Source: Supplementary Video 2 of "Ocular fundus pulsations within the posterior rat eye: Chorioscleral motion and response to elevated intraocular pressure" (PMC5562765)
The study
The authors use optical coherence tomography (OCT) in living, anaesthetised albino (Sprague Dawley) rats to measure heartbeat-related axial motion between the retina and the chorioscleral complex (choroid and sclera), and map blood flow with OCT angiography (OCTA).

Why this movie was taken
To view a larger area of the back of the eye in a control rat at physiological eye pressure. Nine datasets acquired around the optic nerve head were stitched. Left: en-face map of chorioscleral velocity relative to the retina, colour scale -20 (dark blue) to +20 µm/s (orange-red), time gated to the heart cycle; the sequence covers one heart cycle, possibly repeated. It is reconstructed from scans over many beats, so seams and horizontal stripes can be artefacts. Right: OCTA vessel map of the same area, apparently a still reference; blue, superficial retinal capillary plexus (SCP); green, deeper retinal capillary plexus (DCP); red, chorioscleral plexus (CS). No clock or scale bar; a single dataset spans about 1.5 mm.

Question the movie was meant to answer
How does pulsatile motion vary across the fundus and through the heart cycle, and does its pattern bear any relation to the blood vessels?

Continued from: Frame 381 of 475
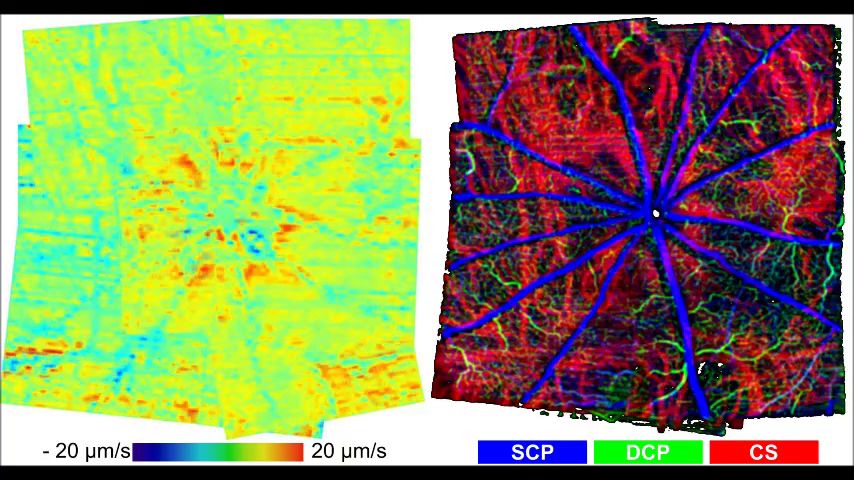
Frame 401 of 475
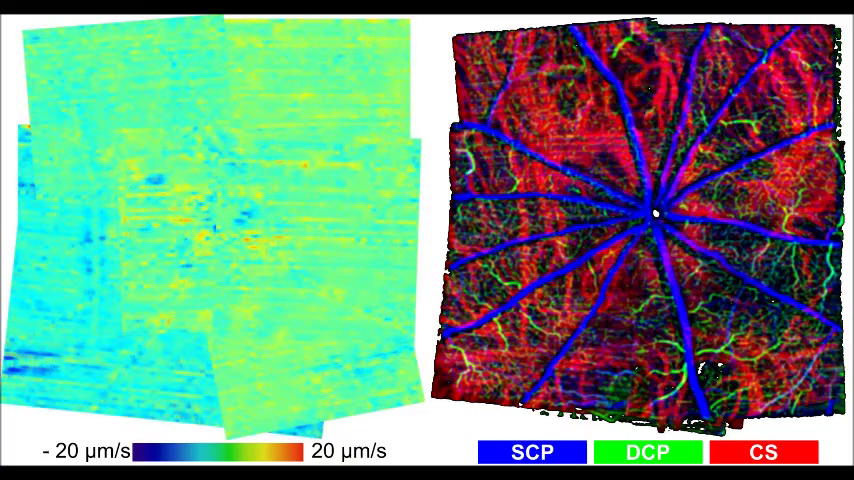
The chorioscleral complex leaves its velocity crest and decelerates through zero: most of the fundus slides from weak positive to near-zero or weak negative velocity, gently at first, then faster, then slowly again. If positive means filling, the choroid is still thickening for part of this fall, and passes its greatest thickness only near the end as drainage and recoil overtake inflow.

The most active tissue falls furthest. Strong patches around the nerve head collapse to small mixed spots, and the peripheral corner drops to slightly negative. Beside the disc the negative ring breaks up while new negative spots settle closer to the disc. All this repeats the fall 95 frames earlier, as expected of a loop.

In the offset sector, strips on either side of the main choroidal line fall below their surroundings. They swing more than the line itself, so a smaller swing alone, which I favoured for such lines, cannot explain them; different timing or disturbed signal beside a large vessel might.

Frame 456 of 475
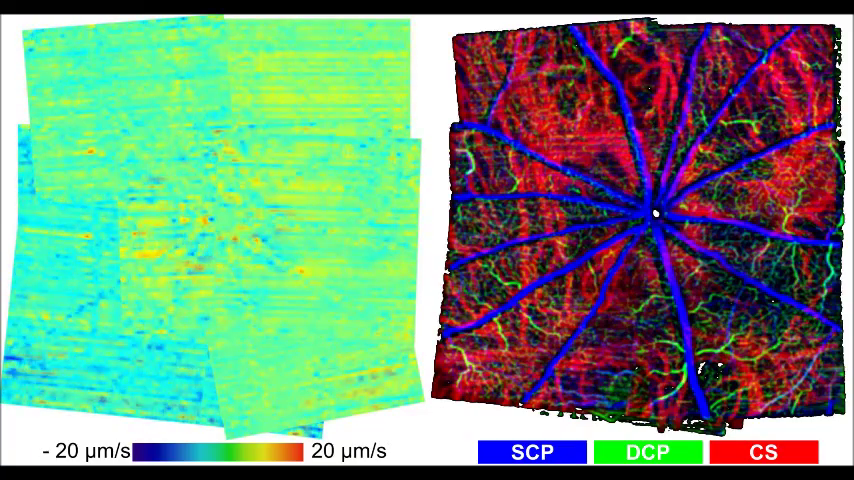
The chorioscleral complex finishes decelerating, drifts at a nearly steady weak negative velocity, then begins another upstroke. If positive means filling, slow drainage and elastic recoil thin the choroid until systolic inflow overtakes them. Isolated positive scan lines precede the general rise, so they cannot reliably mark where inflow starts.

A repeating beat must return the tissue to its starting position, so positive and negative motion should cancel over one cycle. The offset sector fails this test: it is negative for most of the cycle, with only a brief, weak positive phase, which strongly favours a velocity offset there. The patch beside the disc is positive through the drift and breaks up as its surroundings rise. Having been negative at the crest, it could be genuinely oscillating in opposition.

The strips beside the main choroidal line return to the level of their surroundings by the end of the drift, so they reach their minimum early, while the line between them is slightly less negative throughout. The beaded line along a retinal vessel emerges late in the drift and holds into the upstroke.

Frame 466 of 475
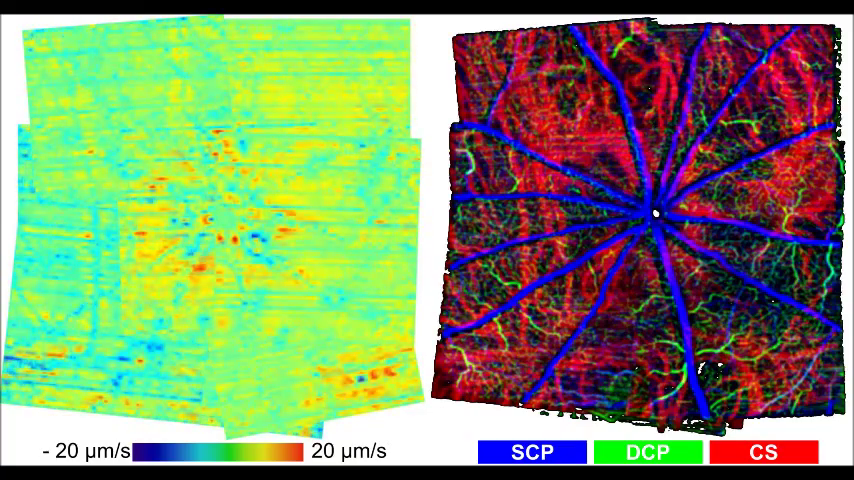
The chorioscleral complex accelerates through its upstroke, taking most of the fundus from near zero to weak positive velocity. If positive means filling, systolic inflow now exceeds drainage and the choroid is thickening; the sequence repeats the earlier, looped rises.

Around the nerve head, positive and negative spots intensify together at nearly fixed sites while the disc stays near zero, suggesting one local pattern scaled up by the pulse. Several narrow negative spokes lie along retinal vessels leaving the disc. One passes through the small area I suggested might be oscillating in opposition, so pulsation or shadowing of that vessel now seems likelier than contrary choroidal motion.

In the strong peripheral corner, one strongly negative spot sits among the strongest positive ones. A continuous tissue sheet could hardly move so differently over so short a distance, so measurement error probably inflates part of that swing. The offset sector rises in step with the rest, revealing lines over choroidal vessels again.

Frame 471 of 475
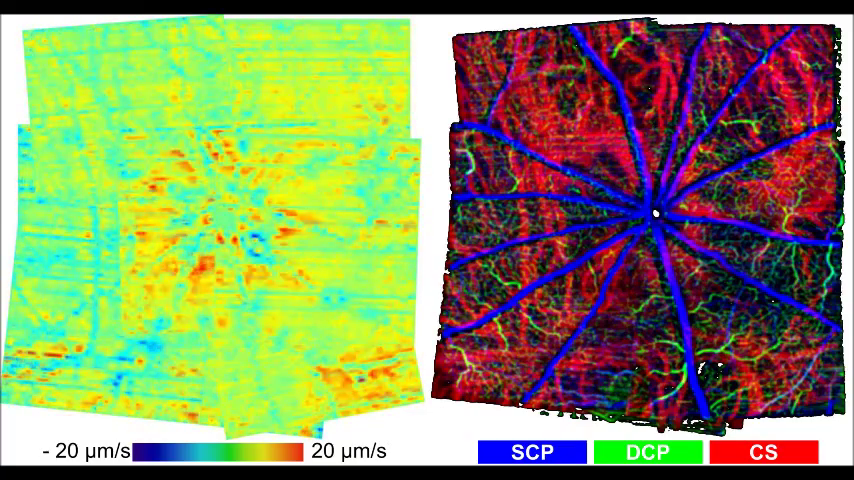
The chorioscleral complex takes another full step of its steady upstroke, and most of the fundus now moves positively. If positive means filling, systolic inflow is pulling further ahead of drainage and the choroid is thickening. The same state appeared 95 frames earlier, so the movie ends just before the crest that opened it.

Around the nerve head, strong positive wedges spread outward between near-zero or negative spokes along retinal vessels, while the disc stays still. In the offset sector, lines over choroidal vessels also stand out. Motion therefore bears a vessel imprint on top of a broad pulse, clearest when the tissue moves fast, although vessels may distort the measurement as well as move differently.

The negative spot in the peripheral corner shrinks as its surroundings strengthen, so my idea of opposite-signed spots scaling up together does not extend there.

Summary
The choroid is fed by posterior ciliary arteries and lies between the retina and the stiffer sclera. Systolic inflow probably thickens it until drainage and elastic recoil catch up. The map shows velocity, so if positive means filling, thickness peaks when velocity falls back through zero. The sign is not given here; related mouse work used positive for anterior motion [PMC8884196], and that convention would reverse this reading.

The movie loops one gated cycle five times: 19 cardiac-phase maps, each held for five frames, giving 95 frames. There is no clock, so real durations are unknown. The chorioscleral complex starts at its positive velocity crest (frame 1), falls through zero to weak negative (about frames 11–21), drifts negatively until near frame 71, then accelerates (frame 91) to the next crest (frame 96). Most of the fundus moves together, to within about one map. A ring around the optic nerve head and two striped peripheral corners swing most, while the disc stays near zero. One lateral sector keeps time with the rest but sits about 3 µm/s lower inside straight borders, so it carries a dataset offset, not a delay.

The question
The movie answers both parts. Motion varies through the cycle as a broad, nearly synchronous pulse, and across the fundus as a stronger ring around the nerve head (frames 91, 281, 376 and 471; falls at 11, 116 and 306).

It also bears a relation to vessels. Along the retinal vessels the chorioscleral signal swings about 3.3 µm/s, against 5.2 away from them, and every large vessel segment swings less than its flanks, out to the periphery. Rotating the vessel map about the disc removes this match. Large choroidal vessels also tend to swing less, most clearly one in the offset sector. The cause is not shown. In mouse eyes, retinal vessels deform nearby tissue, and their flow also casts false motion onto the choroid beneath [PMC8884196], so part of the imprint may be artefact. Straight borders and stripes limit regional comparisons, looped repeats are not independent beats, and the inflow sites cannot be identified.

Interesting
1. The pulse is asymmetric: a positive phase lasting about a third to half of the cycle and a long, weak negative drift (frames 11–96). This could reflect rapid arterial filling and slow venous drainage with recoil. In the study's companion movie, the eye at 15 mmHg likewise peaks at the top of a displayed beat trace, but that trace is unlabelled. I am confident of the shape, less of the cause. Simultaneous ECG, a calibrated sign and direct choroidal thickness measurements would test it.

2. The clearest choroidal line lies on a large vessel and swings about half as much as its flanks, while strips on either side fall and rise early (frames 16–21, 281–286). The vessel may move less and later than the tissue between vessels. I am fairly sure it is anatomical, but it largely stops at a dataset seam, so I am unsure that it is mechanical. Rescanning at a rotated angle could tell.

3. A small area beside the disc is positive during the drift and negative near the upstroke and crest (235, 281, 366, 376). It is the largest of about sixteen patches moving in opposition, fourteen of which touch a retinal vessel. Retinal vessel pulsation could displace the reference retina there, or flow could distort the signal. Tracking retina and sclera separately, in independent beats and other rats, would separate these.

